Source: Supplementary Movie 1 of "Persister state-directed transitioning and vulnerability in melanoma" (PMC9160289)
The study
The authors work on KDM5B, a histone H3K4 demethylase present at very different levels from one melanoma cell to the next. They alter its expression with a doxycycline-inducible gene or with Cpd1, a compound picked from a chemical screen, and examine how the cells behave.

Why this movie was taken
It is the solvent control of a set of three. WM3734 human melanoma cells (BRAF V600E) are treated with DMSO only; the companion movies show Neg4 (10 µM, a structurally related control compound) and Cpd1 (10 µM). The cells lie in a culture dish, in a single greyscale transmitted-light view that looks like phase contrast, with no fluorescent marker. The methods give a ×10 objective and an image every 5 min over 5 days; the file has only 126 frames, so about one per hour if it spans the full 5 days (our estimate). No clock or scale bar is visible in the two frames seen.

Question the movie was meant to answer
How do untreated-type control cells behave over several days, in number, shape, movement and division, as a reference for the treated cells?

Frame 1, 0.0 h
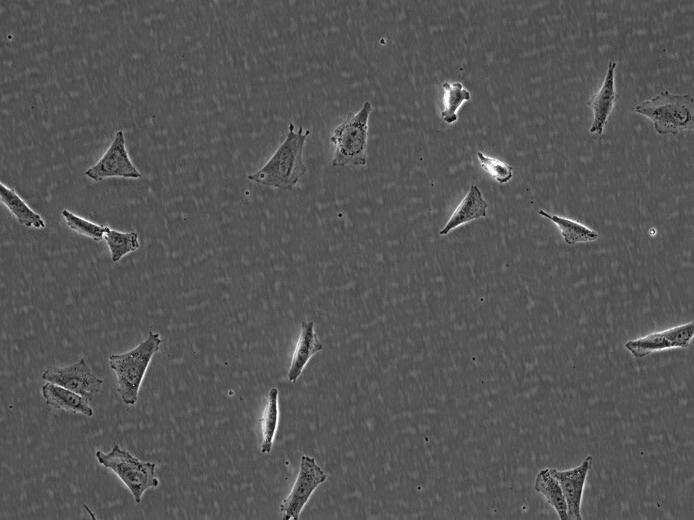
These are WM3734 human melanoma cells, whose mutant BRAF V600E kinase keeps the MAPK pathway switched on and so drives proliferation without normal growth-factor control. Each cell grips the dish through integrin-based adhesions, and its actin and myosin push the front forward and pull in the rear. To divide, such cells normally loosen their grip, round up, split and respread. KDM5B, which removes methyl marks from histone H3K4, varies between cells and is linked in earlier melanoma work to a slow-cycling state when high. It cannot be seen here, because the contrast comes only from cell thickness and refractive index. With DMSO alone, the movie sets the baseline for division, shape and movement against which Cpd1 will be judged.

At the start the culture is sparse: about two dozen attached cells with wide free space around them, so crowding should not yet limit growth. Most are spread into flat triangles or drawn-out spindles with pointed ends, the shape of cells under tension between a few adhesions and probably motile. Several lie in touching pairs, possibly recent sisters, though chance contact would look the same. Two compact cells with strong halos are thicker and less spread; they may be nearing or leaving mitosis, or simply contracted, and one frame cannot decide.

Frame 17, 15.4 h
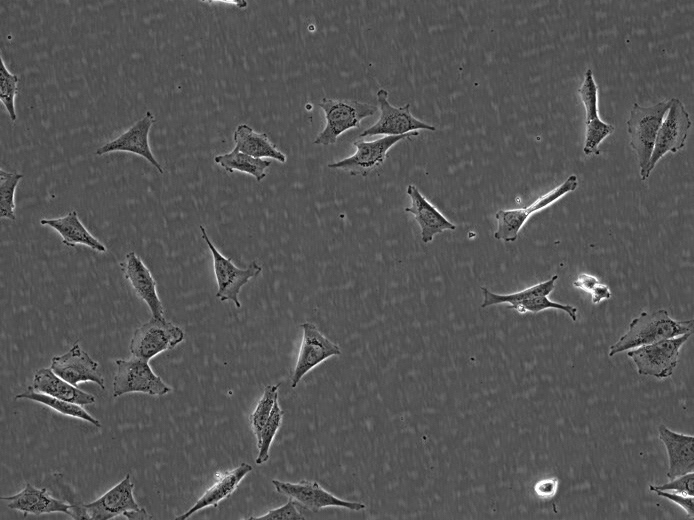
The control population is cycling actively: roughly two dozen cells have become about forty, though some migrated in across the edges. The clearest division is a large triangular cell near the three-cell cluster on the left. It pulled in its tail by 2.9 h, was a rounded two-lobed body by 4.8 h, and by 7.7 h had respread as two flat sisters that still touch at 15.4 h. Cortical actomyosin presumably drove the rounding as adhesions loosened. Other cells rounded at different times and gave pairs, as expected for an unsynchronised culture.

Between divisions most cells crawl, extend long tails and swap neighbours, but one central cell barely moved and did not divide. It might be cycling more slowly, but 15 h is too short to call it slow-cycling.

The two compact cells at 0.0 h had each flattened as a single cell by 1.0 h, so that first compaction was a transient contraction or late spreading, not mitosis. One of them then truly divided: it was a sphere at 3.8 h, lobed at 4.8 h and two spread cells by 5.8 h. Of the haloed cells now, the round one may be entering mitosis; the lobed one could be new daughters or blebbing.

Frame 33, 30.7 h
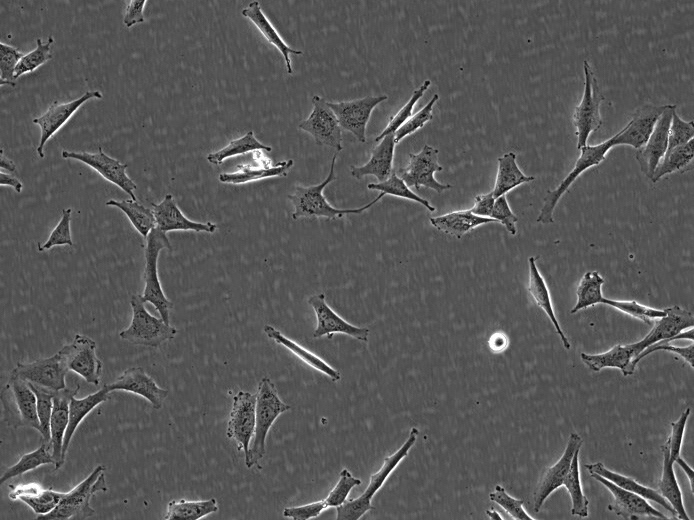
The control population is still proliferating: about forty cells have become roughly sixty, despite unknown traffic across the edges. The nearly immobile central cell corrects our suspicion of slow cycling: it was flat at 18.2 h, round at 20.2 h, two touching spheres from 21.1 to 23.0 h, and two spread daughters by 24.0 h. Little movement therefore did not mean arrest, and these daughters took two to three hours to rebuild their adhesions. In the upper-middle cluster, cells rounded at 27.8 h are replaced by spread neighbours at 30.7 h, including a parallel spindle pair that are probably sisters.

Of the haloed cells at 15.4 h, the lobed one gave way to two small spread cells by 16.3 h, probably daughters. The round one flattened into what looked like one broad cell, but by 25.9 h two cells lie side by side there with no second rounding seen, so it too had probably divided, its daughters at first spread against each other.

The central sisters stay close, while mixed shapes and shifting contacts elsewhere show that motility continues. Daughters and arriving cells build local clusters, yet open dish remains. A formerly spindle-shaped cell is now round, perhaps entering mitosis; the bright lobed material in the upper-left pair could be division or blebbing.

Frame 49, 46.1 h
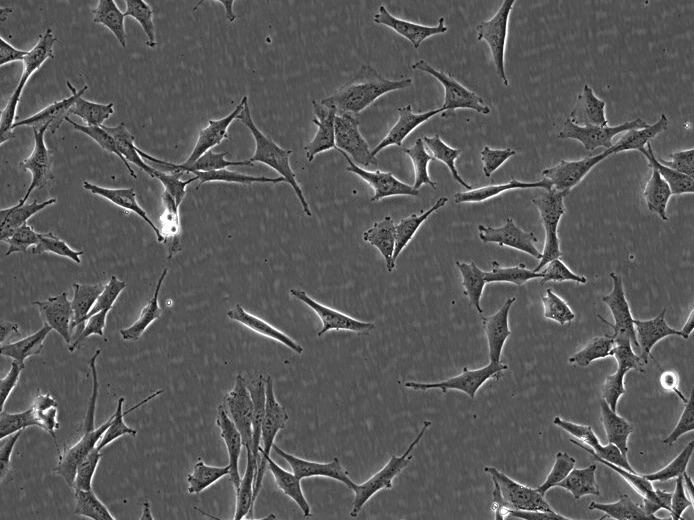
The DMSO control keeps multiplying: about sixty cells are now roughly ninety, nearly two doublings since the start if traffic across the edges balances. The round cell at 30.7 h was indeed mitotic. By 33.6 h two separate spindle-shaped cells had replaced it; they drifted apart, then touched again by 39.4 h. On the right, other cells became two-lobed bodies at 38.4 and 41.3 h and were replaced by spread cells within about an hour, so respreading can be fast. The bright material in the upper-left pair at 30.7 h gave way to extra spread cells by 33.6 h, favouring division over blebbing.

The central sisters have barely moved or redivided 25 h after their mother split, which is still compatible with an ordinary cycle. Elsewhere, cells link through long tails or lie in parallel bundles, probably aligned by contact, while open dish remains. The round, tailed cell on the right may be entering mitosis; the bright clump in the upper-left network could be division, blebbing or death.

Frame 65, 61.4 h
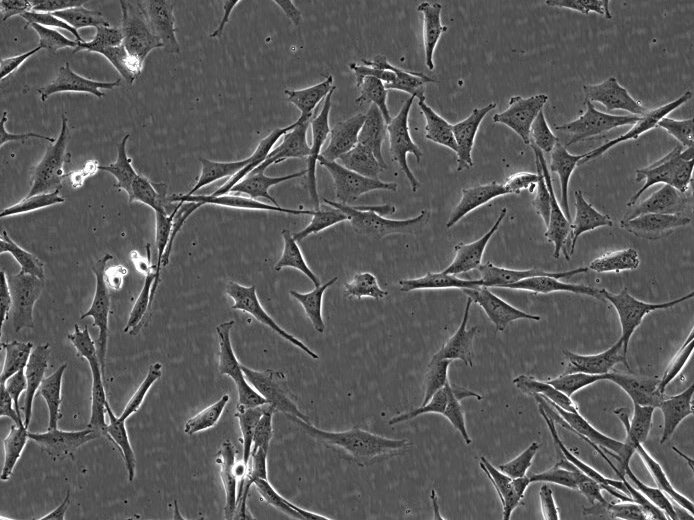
The DMSO control is still proliferating at high pace: about ninety cells are now roughly 110, with exchange across the edges unknown. Mitoses remain scattered in time. A spindle near the top margin rounded at 50.9 h and was replaced by a crossed pair by 53.8 h. Below the centre, two touching neighbours divided one after the other: the first was round at 57.6 h and a bright spindle pair at 58.6 h, just as the second rounded, and four daughters lay there by 59.5 h. The bright clump at 46.1 h gave way to spread cells by 49.0 h, favouring division over death.

The central sisters have parted in timing. The triangular one rounded at 54.7 h, was two-lobed at 55.7 h and two spread cells at 56.6 h, about 34 h after their mother split. Its spindle-shaped sister is still undivided about 40 h after that split, although both grew in the same open patch. Cycle length therefore differs even between sisters, and both exceed the roughly 24 h doubling the earlier counts imply.

Cell contacts remain temporary: an arch of linked cells at the left came apart after 58.6 h, while others joined the upper-middle group and aligned into strands, presumably by contact guidance. The small paired bright bodies at the left could be new daughters, blebbing or dying cells.

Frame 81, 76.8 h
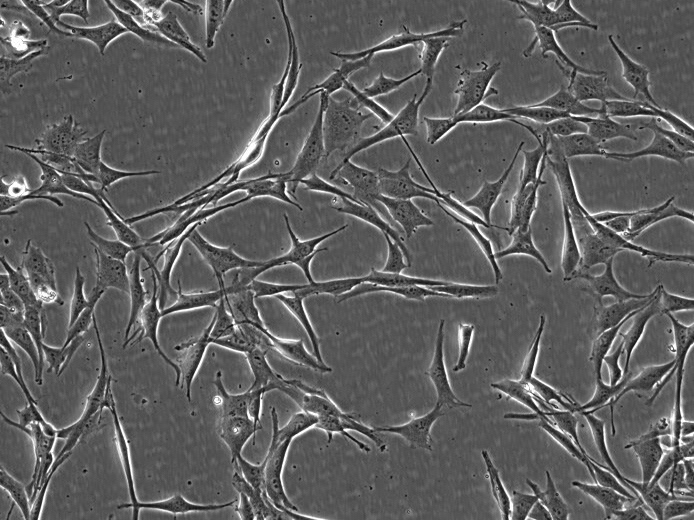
The DMSO control is still dividing: about 110 cells have become roughly 130 to 140, though overlap and traffic across the edges make the count rough. The bright bodies on the left at 61.4 h gave way to a cluster of small spread cells by 64.3 h, favouring new daughters. Several cells on the right were two-lobed together at 66.2 h, and spread cells had replaced them by 69.1 h; others rounded later, so mitoses remain staggered. A cell within the central strand rounded at 73.9 h and is flat again now, perhaps dividing without leaving its neighbours.

Some cells are probably dying. Bright clumps persist in the upper-left group throughout and near the left edge from about 65 h, far longer than the rounding seen here; trapped debris is an alternative.

Cells increasingly join into strands enclosing open dish, presumably by adhesion and contact guidance. The undivided central sister can still be followed as an attached spindle to 72.0 h, about 51 h after its mother split, whereas its sister divided after 34 h. It is the best candidate so far for a slower cycler. Neighbours then crowd over it, and a bright two-lobed body in that bundle at 74.9 h may be its division or a neighbour's.

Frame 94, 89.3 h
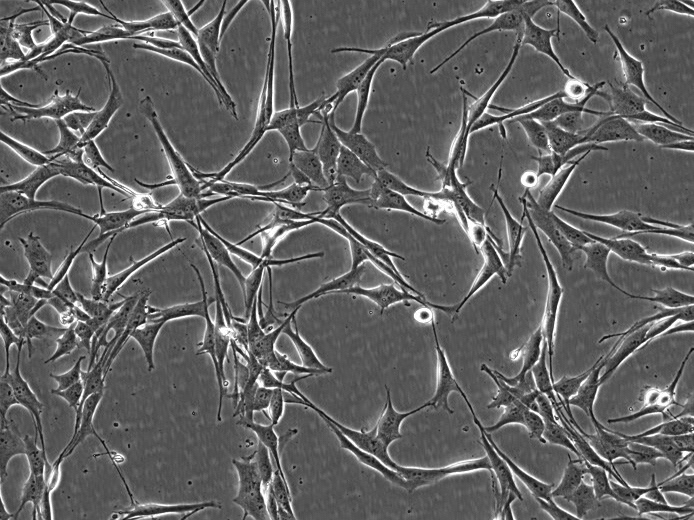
The DMSO control is still dividing, and cells within groups do so without leaving them. In the upper central cluster one cell was rounded at 85.4 h, two small cells lay side by side there at 87.4 h, and they are flat again now, so they are probably respread sisters. An isolated cell rounded in open dish at 82.6 h and had been replaced by spread cells by 84.5 h. Three round cells and a two-lobed body, probably a cell finishing division, are present now, as expected if mitotic rounding is brief and unsynchronised.

The count is perhaps 150, suggesting slower net growth than early on, but overlap, departure or death could explain that as well as crowding.

The left-edge clump is still there: it rides on neighbouring cells as a ring-like refractile body that has not respread for about 24 h, which fits a dead or dying cell. A small refractile body beside a spindle on the right has also stayed since 80.6 h and fits debris better than mitosis, and a new refractile knot formed in the left-centre strand by 88.3 h.

Strands keep remodelling: the long central bundle shortened by 80.6 h while new arches formed below, so contacts remain dynamic.

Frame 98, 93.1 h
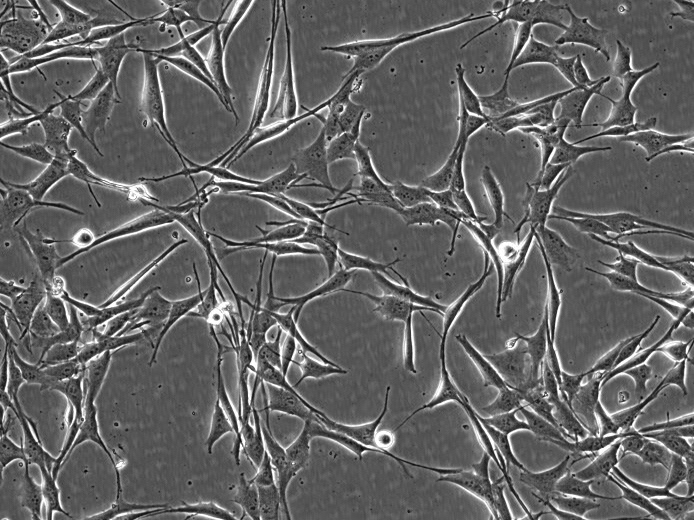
The DMSO control is dividing fast, and this interval shows how brief each mitosis is. A spindle in the upper right was still elongated at 90.2 h, round at 91.2 h, a small pair at 92.2 h and two spread cells now. Such speed suggests that adhesions and cortical tension are quickly rebuilt after the split. The two-lobed body at 89.3 h had become two ruffled, separating cells by 90.2 h, confirming division. The round cell at mid-dish is replaced by a flat cell and a slim spindle, probably its daughters. A cell in a right-hand strand rounded only around 91.2 h and small spread cells followed. With several divisions in under four hours, a general cycle arrest from crowding looks unlikely, though net growth could still be slowing through loss or departure.

At least three round cells are now candidates for mitosis. The refractile bodies beside the right-hand spindle and in the left-centre strand persist, so debris or dying material remains likelier there. Meanwhile, cells from the upper right and lower centre joined into a new strand by 91.2 h.

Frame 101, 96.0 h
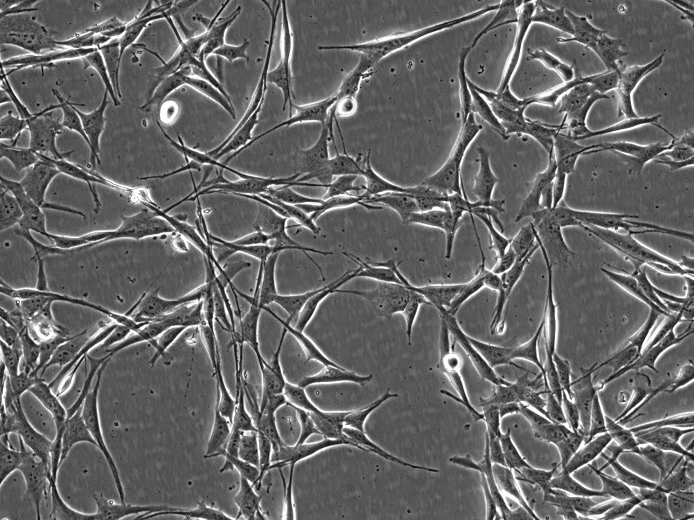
The DMSO control is still in brisk, unsynchronised division. The round cell in the right-centre fork at 93.1 h was two small bodies by 94.1 h and spread cells by 95.0 h, so it divided. Two cells near the upper-right margin were round only at 94.1 h, and flat cells had replaced them an hour later, a brevity that fits mitosis. The left and lower-centre round cells also flattened by 95.0 h, but two daughters are not clear in either.

New roundings are as quick: an upper-left spindle and a triangular cell right of centre were attached at 95.0 h and are round at 96.0 h, presumably through cortical actomyosin contraction as adhesions loosen.

Below the left-centre strand, a cell's long arm thinned to a thread and almost vanished, consistent with retraction. The bright body in the strand beside it faded too, weakening the debris reading, while the refractile knot higher up and the enlarged ring-like body at the left persist and may be dying material.

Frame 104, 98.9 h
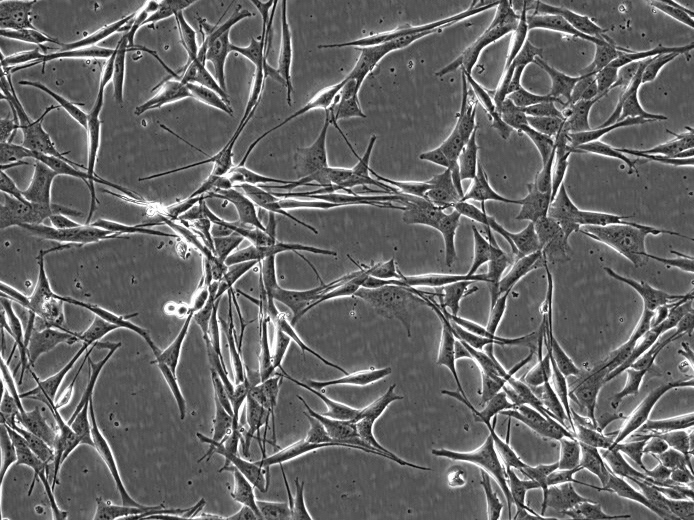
The DMSO control keeps dividing within a network that is also contracting. The upper-middle round cell at 96.0 h was a bright uneven body at 97.0 h and spread cells by 97.9 h, so it probably divided. The cell right of centre looked two-part at 97.0 h, then flattened. A two-lobed body at the right at 97.9 h and a bright clump at the lower right gave way to spread or small rounded cells, favouring division.

The isolated upper-left round cell was gone within an hour, but a broad, ruffled flat cell newly lay in the cluster beside it at 97.0 h. It may have crawled or been drawn back there as it respread, perhaps as daughters, so detachment need not be invoked. A refractile body newly present in lower-centre open dish may be a detached or dying cell. Near the central bundle, a cell round at 97.9 h is now an elongated body with two small spheres, suggesting division with blebbing, or death.

Cells left of that bundle drew apart while others gathered along it, probably through actomyosin pulling. The refractile knot shifted with its strand, so it is attached; the left ring-like body shrank.

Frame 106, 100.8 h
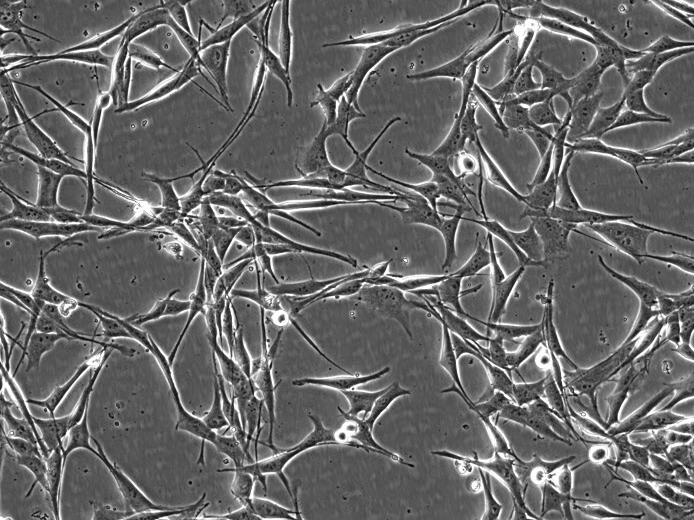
The DMSO control enters another burst of division. An upper-middle spindle pulled in its long tail and was two bright, blebbing bodies at 99.8 h; small spread cells with spiky edges are there now, so it probably divided within about two hours. Blebs fit high cortical pressure as daughters regain adhesion. The body with two spheres beside the central bundle at 98.9 h respread by 99.8 h and now reaches toward the left strand, which argues against death, though two daughters are not clear.

In the lower-centre cluster, flat at 99.8 h, a rounded pair now sits, probably new daughters. About five round, haloed cells have appeared elsewhere, mostly on the right, and are mitotic candidates; this clustering in time may be chance.

The refractile body in lower-centre open dish was knobbly at 99.8 h and lies beside a spindle as two pieces now, favouring death over mitosis. The knot in the left-centre strand persists, while nearby thin processes shortened, showing continued retraction.

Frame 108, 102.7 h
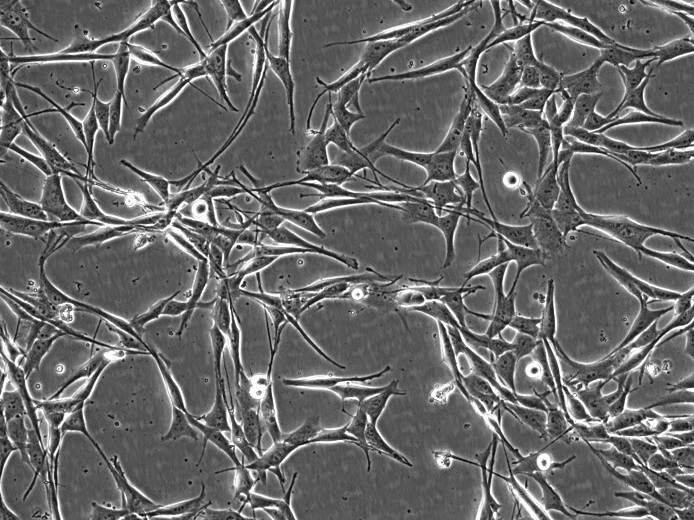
The DMSO control carries its burst of divisions forward, and most of the earlier round cells resolve quickly. At the lower right, one round cell was a lobed body at 101.8 h and small spread cells have replaced it, so it probably divided. In the upper left, a spindle became a bright blebbing pair at 101.8 h and is spread again. A lobed body in the mid-dish strand gave way within an hour to two oval cells side by side, probably sisters. The rounded pair in the lower-centre cluster had already flattened by 101.8 h.

Two right-hand cells instead stay round throughout, outlasting most mitoses seen here; slow mitosis or poor attachment could explain this. A spindle in the upper-right gap has newly rounded, and two touching spheres beside the central bundle are probably fresh daughters.

A ragged refractile clump now lies in open dish beside a cell that was round at 101.8 h. That cell is still in place as a bright, lengthening body, perhaps dividing, so the clump is not its remains; it is more likely dying material or debris that drifted in.

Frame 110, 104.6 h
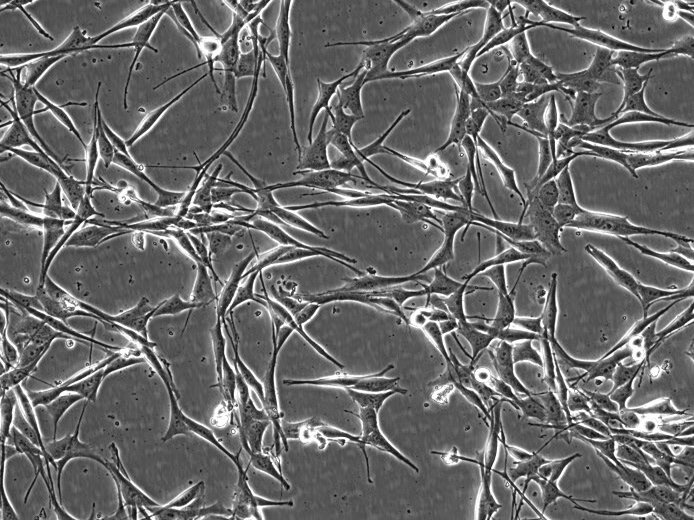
The DMSO control is still completing mitoses while new cells enter them. The two right-hand cells that outlasted most mitoses were each two bodies at 103.7 h and spread cells have now replaced them, so both probably divided; poor attachment looks less likely, and their mitoses were probably just slower. The paired spheres beside the central bundle flattened by 103.7 h, as expected of daughters rebuilding adhesions. The round cell in the upper-right gap became a spindle within an hour, but a second daughter is not clear, so transient contraction remains possible.

Several cells that were flat an hour ago are now lobed or paired, including one in the upper middle, one in the lower-centre cluster with large blebs, and others on the right. Such speed fits actomyosin contraction around division, though the heavily blebbing one could be dying. The upper-left cell that rounded by 103.7 h is still round.

The ragged clump in open dish has neither moved nor respread, favouring dead material.

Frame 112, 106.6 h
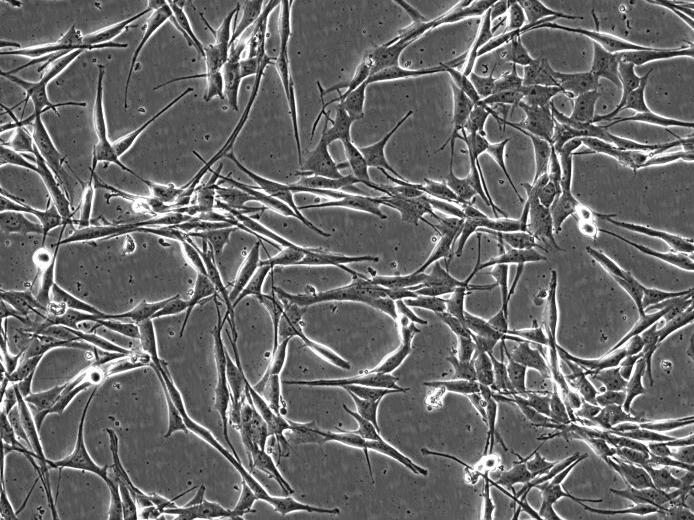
The DMSO control is still dividing quickly, and one cell at the right shows mitosis in sequence. It was a flat spindle at 104.6 h, a sphere trailing thin threads at 105.6 h, and is now two touching spheres. The threads are probably retraction fibres, anchors left as adhesions loosen, though neighbours' tails overlap there.

Most earlier lobed or paired cells had flattened by 105.6 h. They include the heavily blebbing one in the lower-centre cluster, which argues against death. Small spiky cells replaced the upper-left round cell, so it probably divided.

A round cell on the central strand stood apart in open dish at 105.6 h. Two elongated cells, perhaps its daughters, now link that strand to the spindle pair below, suggesting that respreading helps build the network. Two cells at the left have newly rounded. The ragged clump remains unspread while a neighbouring spindle reaches it, still favouring dead material.

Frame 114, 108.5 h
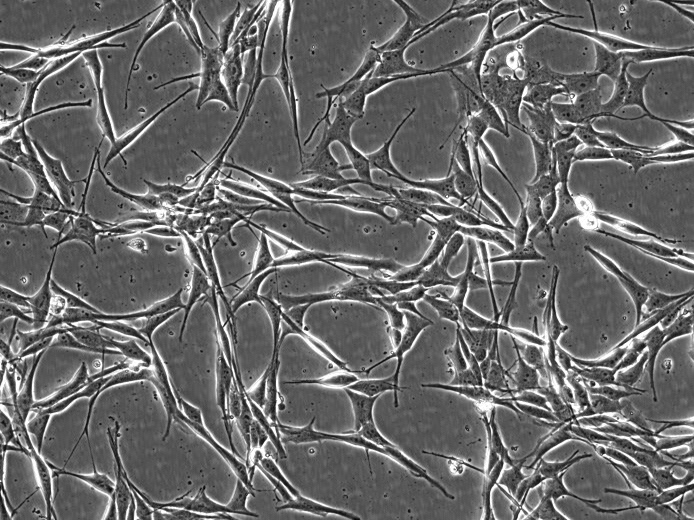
The DMSO control is still finishing mitoses quickly, though daughters vary in how soon they regain their grip. The lower of the two left-hand round cells was a pair of touching spheres at 107.5 h and has been replaced by flat cells along its strand, confirming division. The upper one sat by the next strand at 107.5 h with a thread trailing below, probably drawn there by tension in its remaining attachments. Flat cells occupy that spot now, but two daughters are not clear. By contrast, the two right-hand spheres are still rounded and bright after about two hours. That is slower than most here but not yet abnormal, since the central daughters early in the movie also stayed as spheres for about two hours before spreading.

The left-centre knot flared into bubbly blebs at 107.5 h, then mostly faded among flat cells, suggesting a division beside or within it. A cell in the upper-right cluster has newly rounded.

The ragged clump left its open spot by 107.5 h, when a bright body appeared at the nearby strand junction. The adjoining spindle may have dragged it there, which is compatible with dead material.

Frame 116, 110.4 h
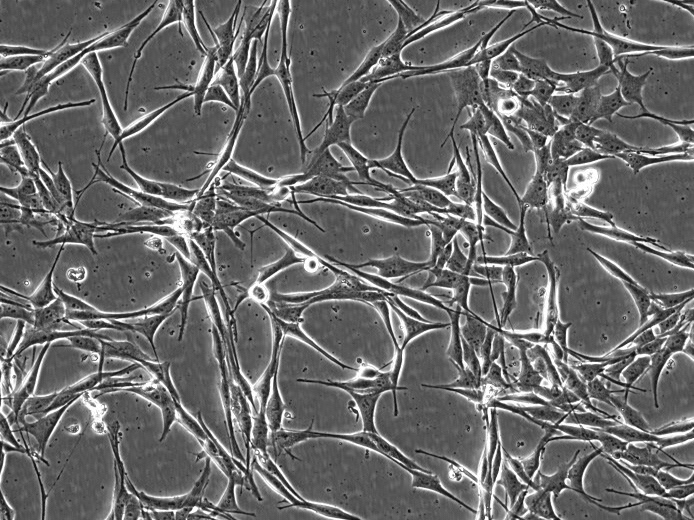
The DMSO control is still dividing briskly, though some cells now regain their grip poorly. In the lower centre, a flat spindle was two touching spheres at 109.4 h and is already flattening, so it probably divided. Bright rounded bodies at the right margin and in the right-centre strand at 109.4 h also gave way to flat cells within an hour, as rapid adhesion rebuilding would allow.

At the lower left, a spindly cell became a sphere hung on long threads at 109.4 h. A chain of blebbing bodies now lies along the thread's path near the strand, suggesting that tension in retraction fibres drew it there while dividing, or breaking up.

The slow right-hand spheres are now a bubbly, irregular clump four hours on, making death likelier, although a neighbour that rounded at 109.4 h confuses tracking. The left ring-like body has left its strand, and a similar refractile body lies in open dish, favouring detached dying material. Three newly round cells, two near mid-dish and one in the upper-right cluster, are the next mitotic candidates.

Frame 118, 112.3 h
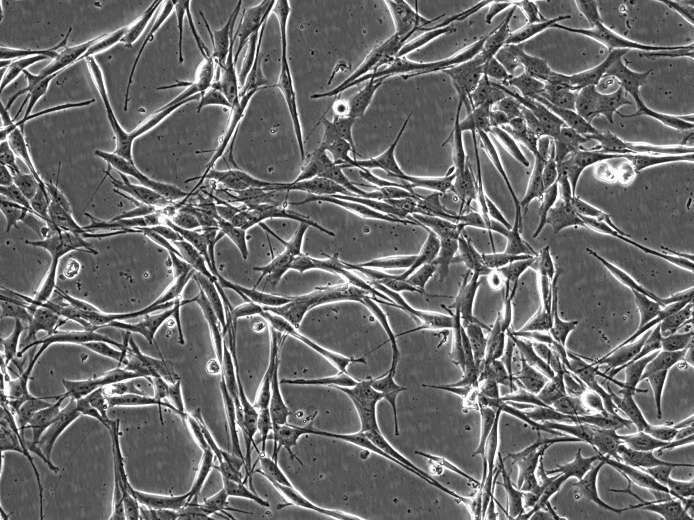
The DMSO control is still sending cells into mitosis, while earlier candidates resolve quickly. The upper-right round cell looked two-part at 111.4 h and flat cells occupy its place now, so it probably divided. The two mid-dish round cells had also gone by 112.3 h: one was a tapering bright body at 111.4 h and a flat, many-armed cell lies there now, but two daughters are not clear in either case.

Two cells, in the upper middle and the right-centre strand, were flat at 111.4 h and are round now; another is swelling at the lower right. Such fast rounding fits actomyosin contraction as adhesions loosen.

The slow right-hand clump again shows two bubbly spheres nearly six hours after pairing, and has shifted as a unit toward the margin. This fits weakly held, dying cells or daughters that failed to respread. The lower-left chain was gone by 111.4 h, leaving two small refractile bodies that then also vanished; some cells may have rejoined the strand, the rest probably detached.

